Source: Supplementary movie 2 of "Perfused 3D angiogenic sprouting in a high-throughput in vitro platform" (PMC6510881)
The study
The authors culture human endothelial cells (HUVEC-VeraVec) as perfused microvessels against a collagen-1 gel in a 40-unit microfluidic plate on a rocker, and test how the cells respond to gradients of angiogenic factors (VEGF, S1P, PMA) and to perfusion.

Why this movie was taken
It follows one microfluidic unit over time in transmitted light, with no fluorescent marker. Three channels run horizontally: the perfusion channel seeded with endothelial cells (top), the collagen gel channel (middle) and the opposite, basal perfusion channel (bottom), separated by narrow ridges called PhaseGuides. Factors are added on the basal side. The text cites Movies 2 and 3 together for cultures given angiogenic factors and later returned to the original medium with low growth factor levels. The file has no caption of its own, so the exact cocktail, the time of any medium change, the frame interval and the scale are not known.

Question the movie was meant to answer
What happens to the endothelial cells, the gel and the opposite channel over the culture period, including after any change of medium?

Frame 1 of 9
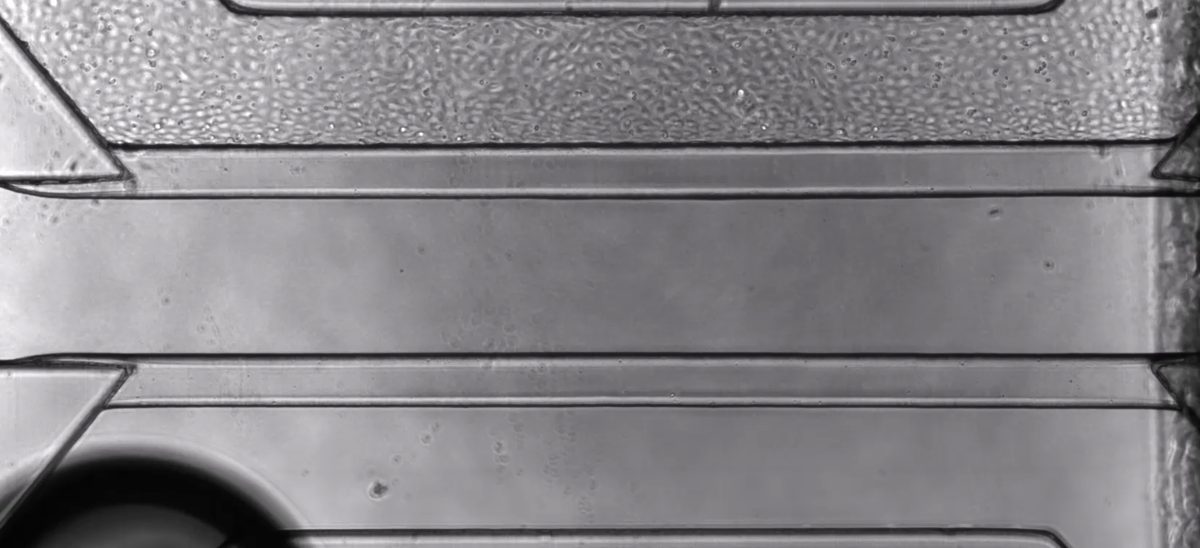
Human endothelial cells have lined the perfusion channel as a confluent sheet, the wall of a model microvessel whose apical side faces the medium and whose side wall rests on collagen-1. Their small, tightly packed, cobblestone-like outlines fill that channel from end to end and stop abruptly at the PhaseGuide, with only a few bright, rounded cells that could be dividing or dying. Contacts between neighbours, in other work built largely on VE-cadherin, normally hold such a layer quiescent and limit leakage. The rocker drives flow back and forth through the lumen, supplying nutrients and shear.

The experiment asks whether factors placed in the opposite channel, diffusing through the gel toward the basal face of the cells, can break this quiescence. VEGF can select leading tip cells, S1P promotes migration and junction stability, and PMA activates protein kinase C and raises matrix protease production, so invading cells could degrade collagen and trail multicellular sprouts.

None of that is visible yet. The collagen is clear of sprouts and the basal channel holds no endothelial layer; the few isolated specks there are probably debris or stray cells. This is therefore an intact, uninvaded starting state, although transmitted light cannot show whether the junctions are sealed or a gradient is already present.

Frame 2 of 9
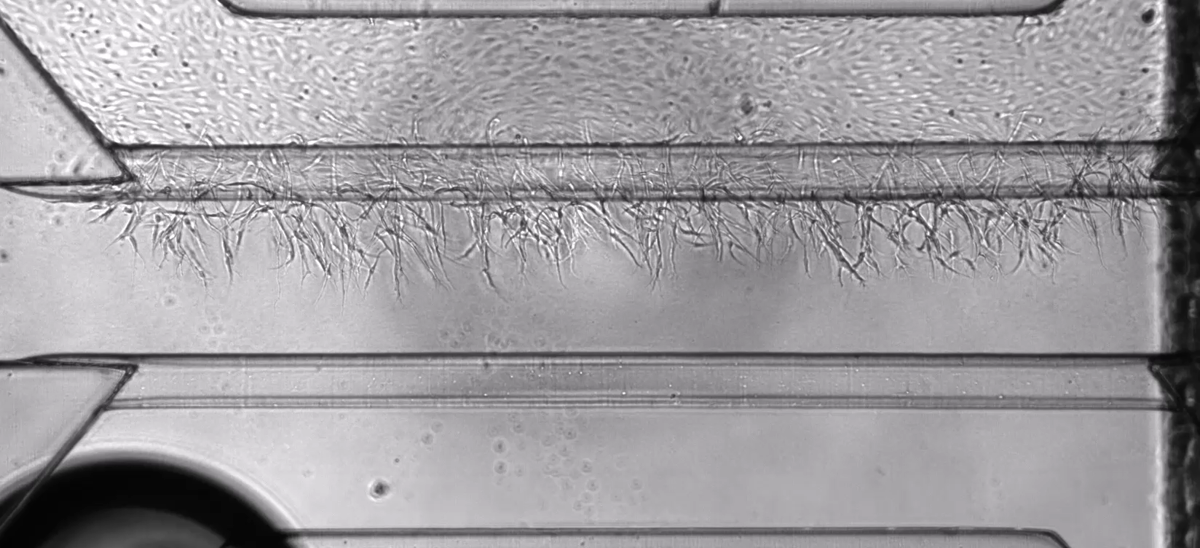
The endothelium has left quiescence and is invading the collagen along nearly the whole vessel wall. Dense, branching sprouts cross the PhaseGuide region, and the longest reach roughly halfway through the gel. Their thin, pointed ends lead toward the basal channel, as expected of tip cells extending protrusions up a gradient, with thicker strands, probably follower cells, behind them. Direction alone does not prove chemotaxis, since the gel lies only on this side. Advancing through collagen probably requires membrane-bound matrix proteases as well as actin-driven traction.

The parent layer still covers its channel, so the vessel is supplying sprouts without obvious depletion; division may be replacing cells, but none is resolved. Its cells have changed from cobblestone to elongated, spindle-like shapes, consistent with angiogenic activation, particularly by PMA if present, although flow can also elongate endothelium. The sprout front has not reached the basal channel, and lumens cannot be confirmed here.

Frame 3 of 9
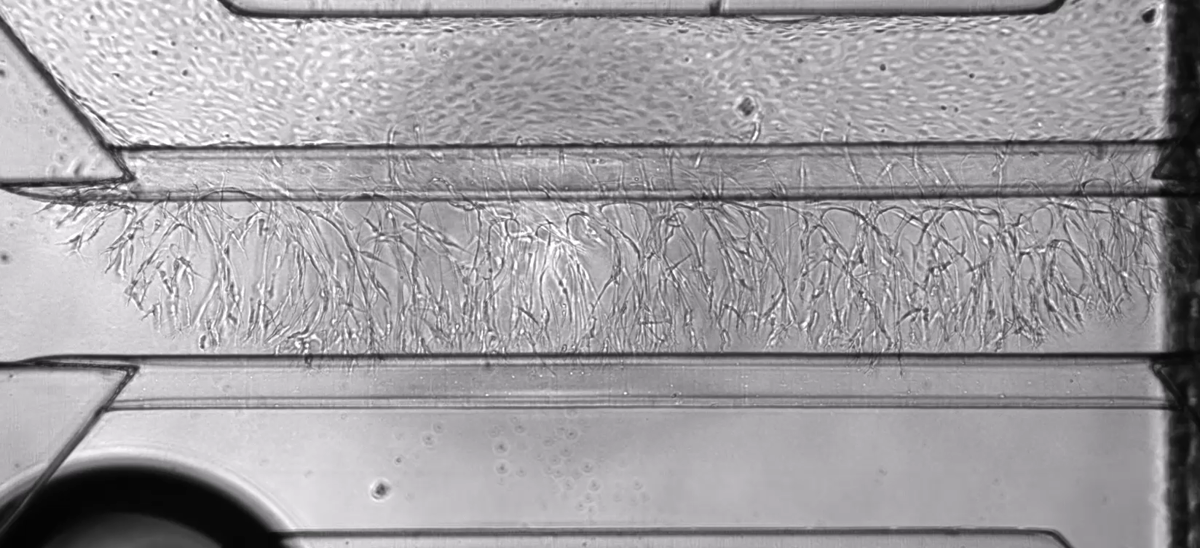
The sprouts have crossed almost the whole open collagen, and along the middle of the vessel their tips now reach the far PhaseGuide, with a few just passing its edge. That the strands run nearly parallel toward the factor source strengthens the case for a sustained gradient, though the gel geometry would also channel them. Sprouts near both ends lag, and at the open end of the gel some fan outward, perhaps because the gradient is weaker or differently oriented there.

Behind the front, the parent wall itself is probably moving into the collagen. The bushy sprouts over the near PhaseGuide have largely given way to a smoother zone with fine lengthwise streaks, which ends at the open gel in scallops slung between sprout bases. Such arches resemble sprouts joining, but more likely outline a widening lumen: dye in the parent vessel of other units from this study fills this strip up to a similar scalloped border.

The parent cells remain about as closely spaced as before despite this export, making replacement by division more likely, although the sheet has lifted from the outer channel wall at one spot. The basal channel is still uncolonised, and open sprout lumens remain unproven here.

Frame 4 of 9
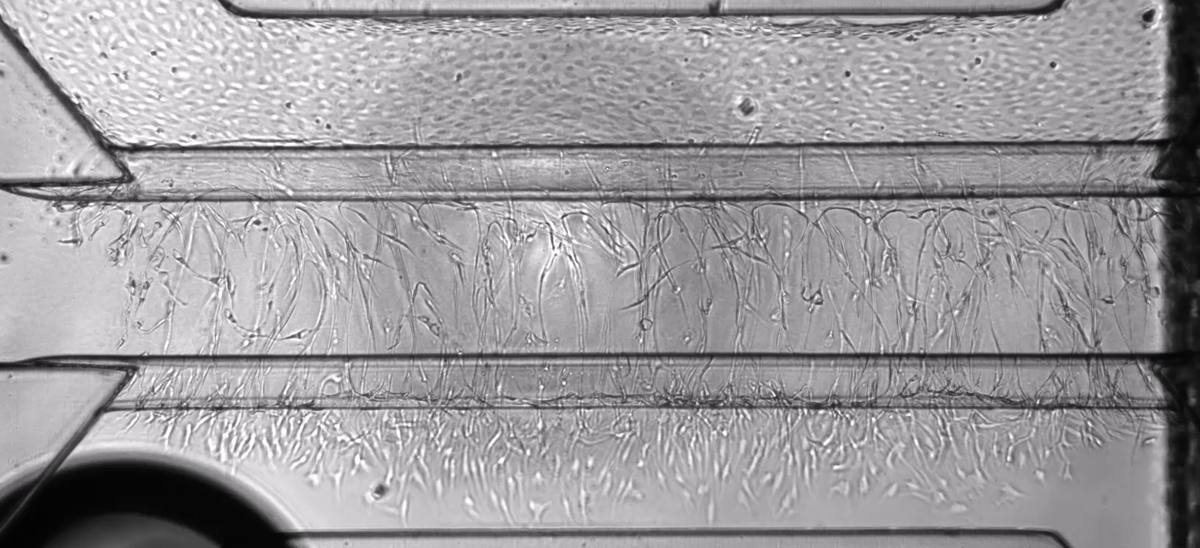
The endothelial cells have broken out of the collagen and are colonising the basal channel, the source of the factors. Along nearly the whole far PhaseGuide, elongated cells emerge and fan across the channel, some almost reaching its opposite wall. They are still loosely spaced and mostly point away from the gel, so this is a migrating front rather than a sealed layer. Freed from having to remodel collagen, cells probably advance faster here, with division possibly adding to their number. Where they leave the collagen, they are already gathering into a dense, ragged line, the likely beginning of a lining on the gel face.

Within the gel, the dense brush has resolved into fewer, longer strands spanning both sides, consistent with pruning and merging. Some have paired, parallel edges that suggest lumens, but flow through them is unproven. At the open end of the gel, short sprouts have stalled or broken up, while others curve sideways toward neighbours, probably as directional cues weaken or cells seek contacts.

The parent cells remain elongated along the channel, so they show no return to the quiescent cobblestone state. Their sheet has peeled farther from the outer channel wall, leaving clear gaps, probably under its own tension. A medium change cannot be identified.

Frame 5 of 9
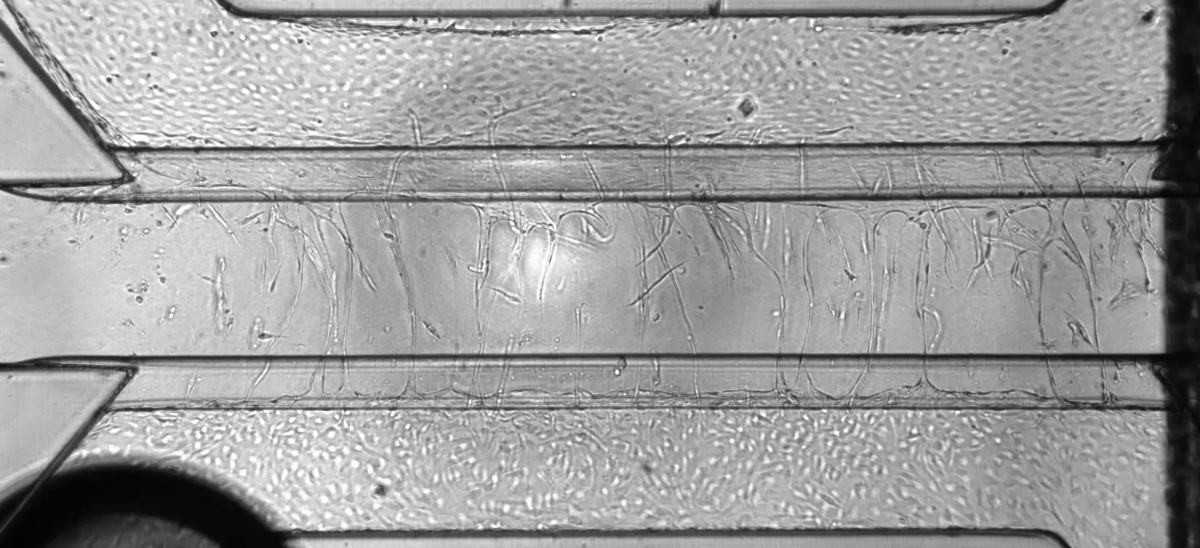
The endothelium is switching from invasion to consolidation, building a second vessel wall while pruning the sprouts that link it to the first. The cells in the basal channel now reach its opposite wall as a nearly continuous layer. They have lost their forward-pointing spindle shapes for shorter, less aligned ones, as expected when crowding and new contacts halt migration. Division probably helped fill the space.

In the collagen, many fine strands have disappeared, about a third of those crossing mid-gel and more near the basal side. The survivors are smoother and often double-edged, and several flare at the basal side into a continuous lining that covers roughly the outer third of the far PhaseGuide. This strengthens the case for lumenised connections, though flow is still unproven. Other strands end blindly, and isolated spindle cells and rounded remnants, especially at the open end of the gel, suggest retraction, detachment and some death.

Lower growth factor levels after a medium change could explain this, as could a gradient flattened by the new layer. In mouse retina and zebrafish, low-flow segments regress by cells migrating out while high-flow ones are stabilised [PMC4401640], so flow may be selecting survivors here. The parent sheet has pulled off its outer wall along longer stretches as dense bands, so its tension is not confined to the gel side.

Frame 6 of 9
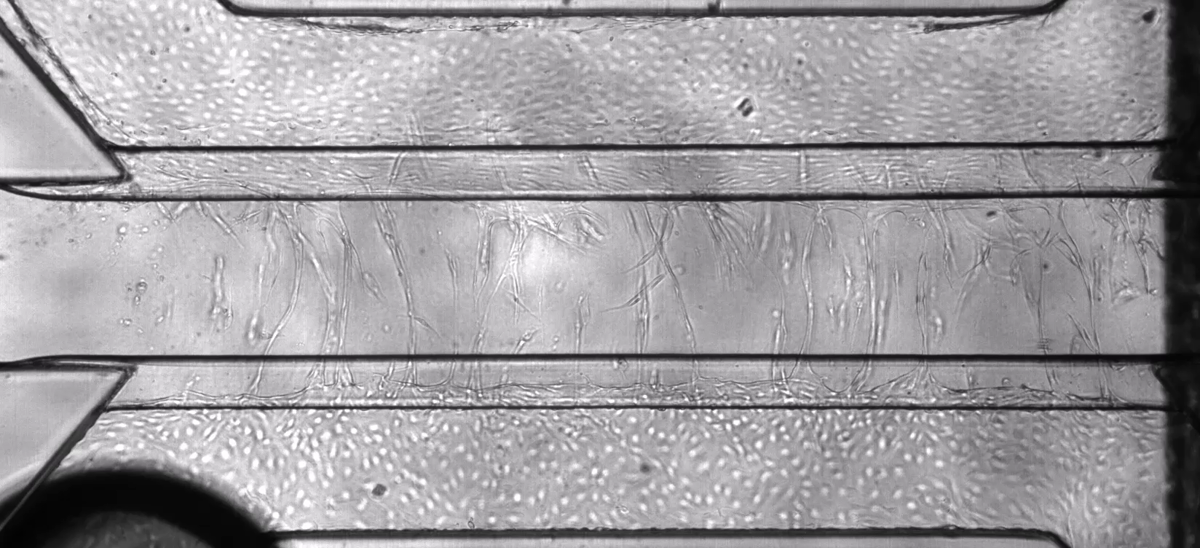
The new basal endothelium is now pushing its wall back toward the gel, while the sprouts within the collagen mostly hold. Its lining over the far PhaseGuide has advanced from roughly a third of the strip to nearly half, with elongated cell bodies now visible in it, and has extended into the corner at the open end, where it was patchy before. Protease activity, traction on the collagen or crowding from behind could each drive this. The curved sprout nearest that corner persists and flares into the lining, as expected if sprout and wall are joining into one endothelial surface, though an open lumen is unproven.

In the basal channel, cells remain a near-continuous layer with bright, regularly spaced bodies, consistent with flattening and maturing contacts. On the parent side, cells are also plainer over the near PhaseGuide, lying lengthwise up to the scalloped gel edge, so both vessel walls now extend onto their ridges.

Pruning continues only on a small scale. One short strand near the open end has become beaded, probably by retraction or death, while rounded remnants nearby stay unconnected. Strand numbers are otherwise almost unchanged, although some look thicker because the focal plane has shifted. The parent layer stays confluent away from its lifted outer margin; no medium change can be identified.

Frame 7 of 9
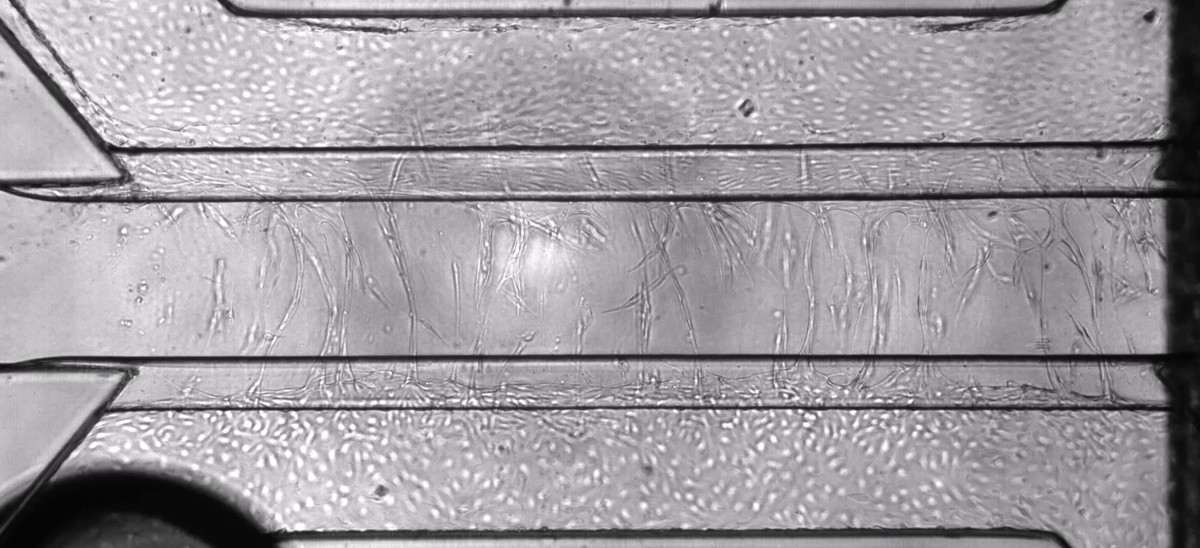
The sprouts are largely held in place while the basal wall keeps edging into the collagen, and no new wave of invasion leaves the parent vessel. The main bridging strands and forks hold their positions, so their junctions and matrix contacts are probably maturing. The smooth arches at the parent side also stay put; they more likely mark the edge of the parent lumen than joins between sprouts.

Remodelling is local and runs both ways. One strand in the half toward the open end has lost its forked upper end and become a single smooth, tapered process, consistent with a cell withdrawing protrusions. Nearby, two isolated segments have instead sent pointed processes toward the basal edge, so cells cut off from both walls are still motile. Several blind-ended sprouts, which are unlikely to carry through-flow, persist, so rapid flow-based selection gains little support here.

The basal lining now covers about half of the far PhaseGuide and rises highest where bridging strands enter it, perhaps because cells climb along the strands or the strands widen at their bases. Cells in the basal channel itself are no more crowded than before, so any extra cells are probably going into this advancing edge. The parent layer remains confluent.

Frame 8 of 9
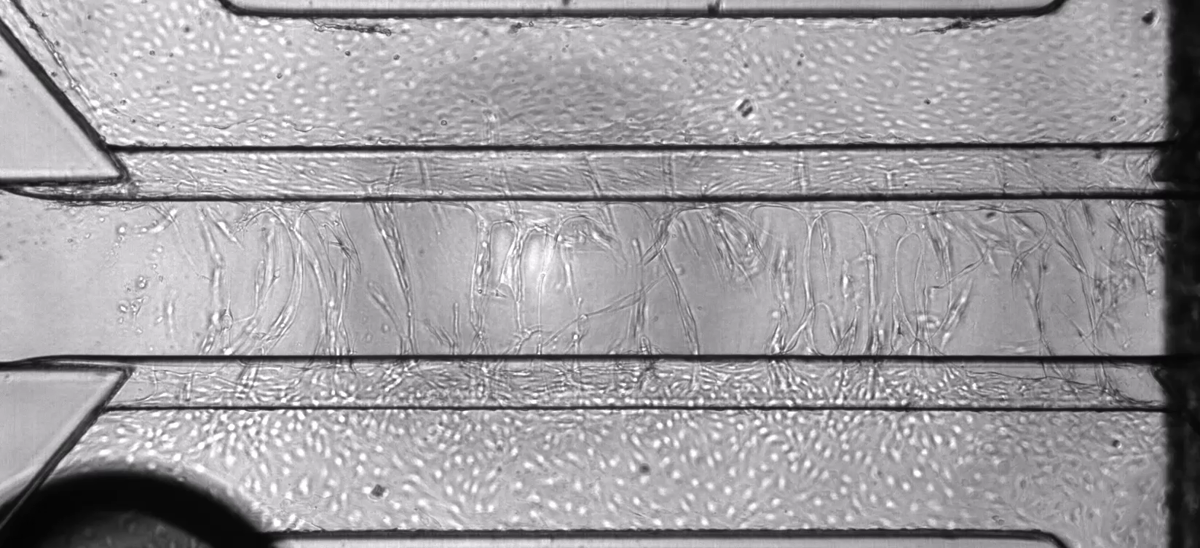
The basal endothelium is invading back into the collagen, so sprouting now comes from the new wall as well as from the old one. Its lining, which covered about half of the far PhaseGuide, now fills most of the strip up to the open gel, except near the two ends. From that edge, branched, pointed strands, some ending blindly, rise into collagen that was empty before. Both the moved edge and these free tips make invasion from the basal side more likely than late arrival of parent sprouts, though some strands may be merging with the wall. Renewed stimulation, a weakened or reversed gradient, or crowding of the basal layer could drive it; the cause is not visible.

Connections are also being added. Near the open end, a strand from the parent wall now reaches the segment that had looked isolated, and a neighbouring cell sends a thin process sideways to the next strand. Farther along, oblique strands lengthen across between sprouts, consistent with anastomosis, although overlap in depth could create some apparent joins.

Both channel layers remain confluent, so this remodelling leaves neither visibly depleted. Rounded remnants persist at the open end, but one cluster now bears short protrusions, so some of those cells are probably alive.

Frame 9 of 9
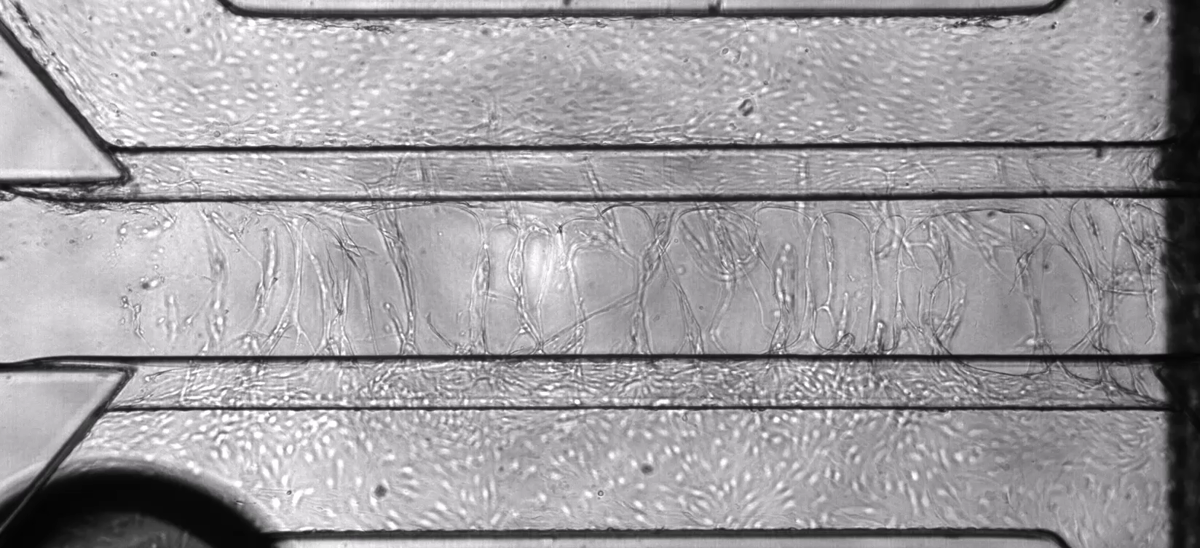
The endothelial cells are still joining sprouts into a network. In the half of the gel away from its open end, a blind-ended sprout from the parent side has lengthened and met a small arch rising from the basal edge, closing a loop. Next to it, a strand has linked up to the parent-side border through a new branched junction. In the middle, crossing strands have merged into a thicker, double-edged trunk, and a neighbouring strand has widened into a smooth tube-like bridge, consistent with fusion and lumen growth. An isolated spindle cell within the network has faded to fragments, probably by death or retraction, though focus could contribute. At the open end, by contrast, a cluster of rounded cells has drawn out into a chain with a pointed process, so isolated cells are not simply being cleared.

At the basal edge, strand bases broaden into smooth curves continuous with the new wall, probably as junctions mature and tension rounds the corners. Cells in both channels look more elongated and swirled while staying confluent, perhaps from flow or renewed motility.

The movie thus ends with two endothelial walls bridged by a network that was first thinned and then partly rebuilt. Its perfusion, and any role of a medium change, remain unproven.

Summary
Human endothelial cells begin as a confluent, cobblestone vessel wall beside cell-free collagen (frame 1; the frame interval is unknown, so times are frame numbers). By frame 2 they elongate and send dense, pointed sprouts about halfway through the gel, as expected when angiogenic factors recruit tip cells and matrix proteolysis. Tips reach the far PhaseGuide by frame 3, while the parent wall probably follows over the near PhaseGuide to a scalloped edge, and cells spread into the basal channel by frame 4. By frame 5 they form a nearly continuous second layer, while about a third of the strands at mid-gel are lost and some survivors are double-edged. The parent layer stays confluent with similar cell spacing, apart from peeling at its outer wall, so division probably replaced emigrants. In frames 6–7 the sprouts mostly hold, but the basal lining edges back toward the gel. In frames 8–9 it fills most of the far PhaseGuide, new strands rise from it, and loops and thicker bridges form. The likely logic is that a gradient drives invasion, then arrival at the source and crowding favour contact and pruning, before a second, basal-side invasion. Focus shifts make strand counts approximate.

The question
The movie answers partly. It clearly shows that the endothelium invades the gel (frames 2–3), enters the opposite channel (frame 4) and lines it (frame 5 onward), while the original wall persists. The bridging network is thinned, not lost, by frame 5, then partly rebuilt in frames 8–9. The response to a medium change remains unanswered: none is marked, and the shift between frames 3 and 5 could equally reflect a gradient lost once cells reached the source. A companion unit (Movie 3) follows much the same course to frame 5, but then its basal lining withdraws and its basal sheet pulls from the channel walls by frames 8–9. The two may have differed in late medium, but neither file says so. This movie cannot show open lumens, perfusion or barrier function; in other units of the study (Movie 1), dye crosses from parent to basal channel through bridging sprouts once they connect, and the surrounding collagen stays mostly dark.

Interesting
First, the basal lining advances back toward the gel, from about a third of the far PhaseGuide (frame 5) to half (frame 7) and most of it (frame 8), then strands rise from it. The direction is fairly certain, the cause is not; it could be persisting factors, protease activity, traction or crowding. Labelled collagen, cell tracking and protease inhibition, with and without factor withdrawal, would test this.

Second, looping resumes late (frames 8–9), after apparent stabilisation and together with the basal invasion. It may therefore reflect renewed stimulation rather than a low-factor state. Many parent-side arches are probably the scalloped edge of the parent lumen, not fused sprouts, so only joins formed between frames should count. Confidence is moderate. Confocal stacks with VE-cadherin and a lumen dye would test it.

Third, some blind-ended sprouts and isolated cells persist long after bridges form, and a few resume extending, so lack of flow may not suffice for rapid pruning. Confidence is low without perfusion data. Fluorescent beads or dextran, a death reporter, and cultures with the rocker stopped could relate each strand's flow to its fate.

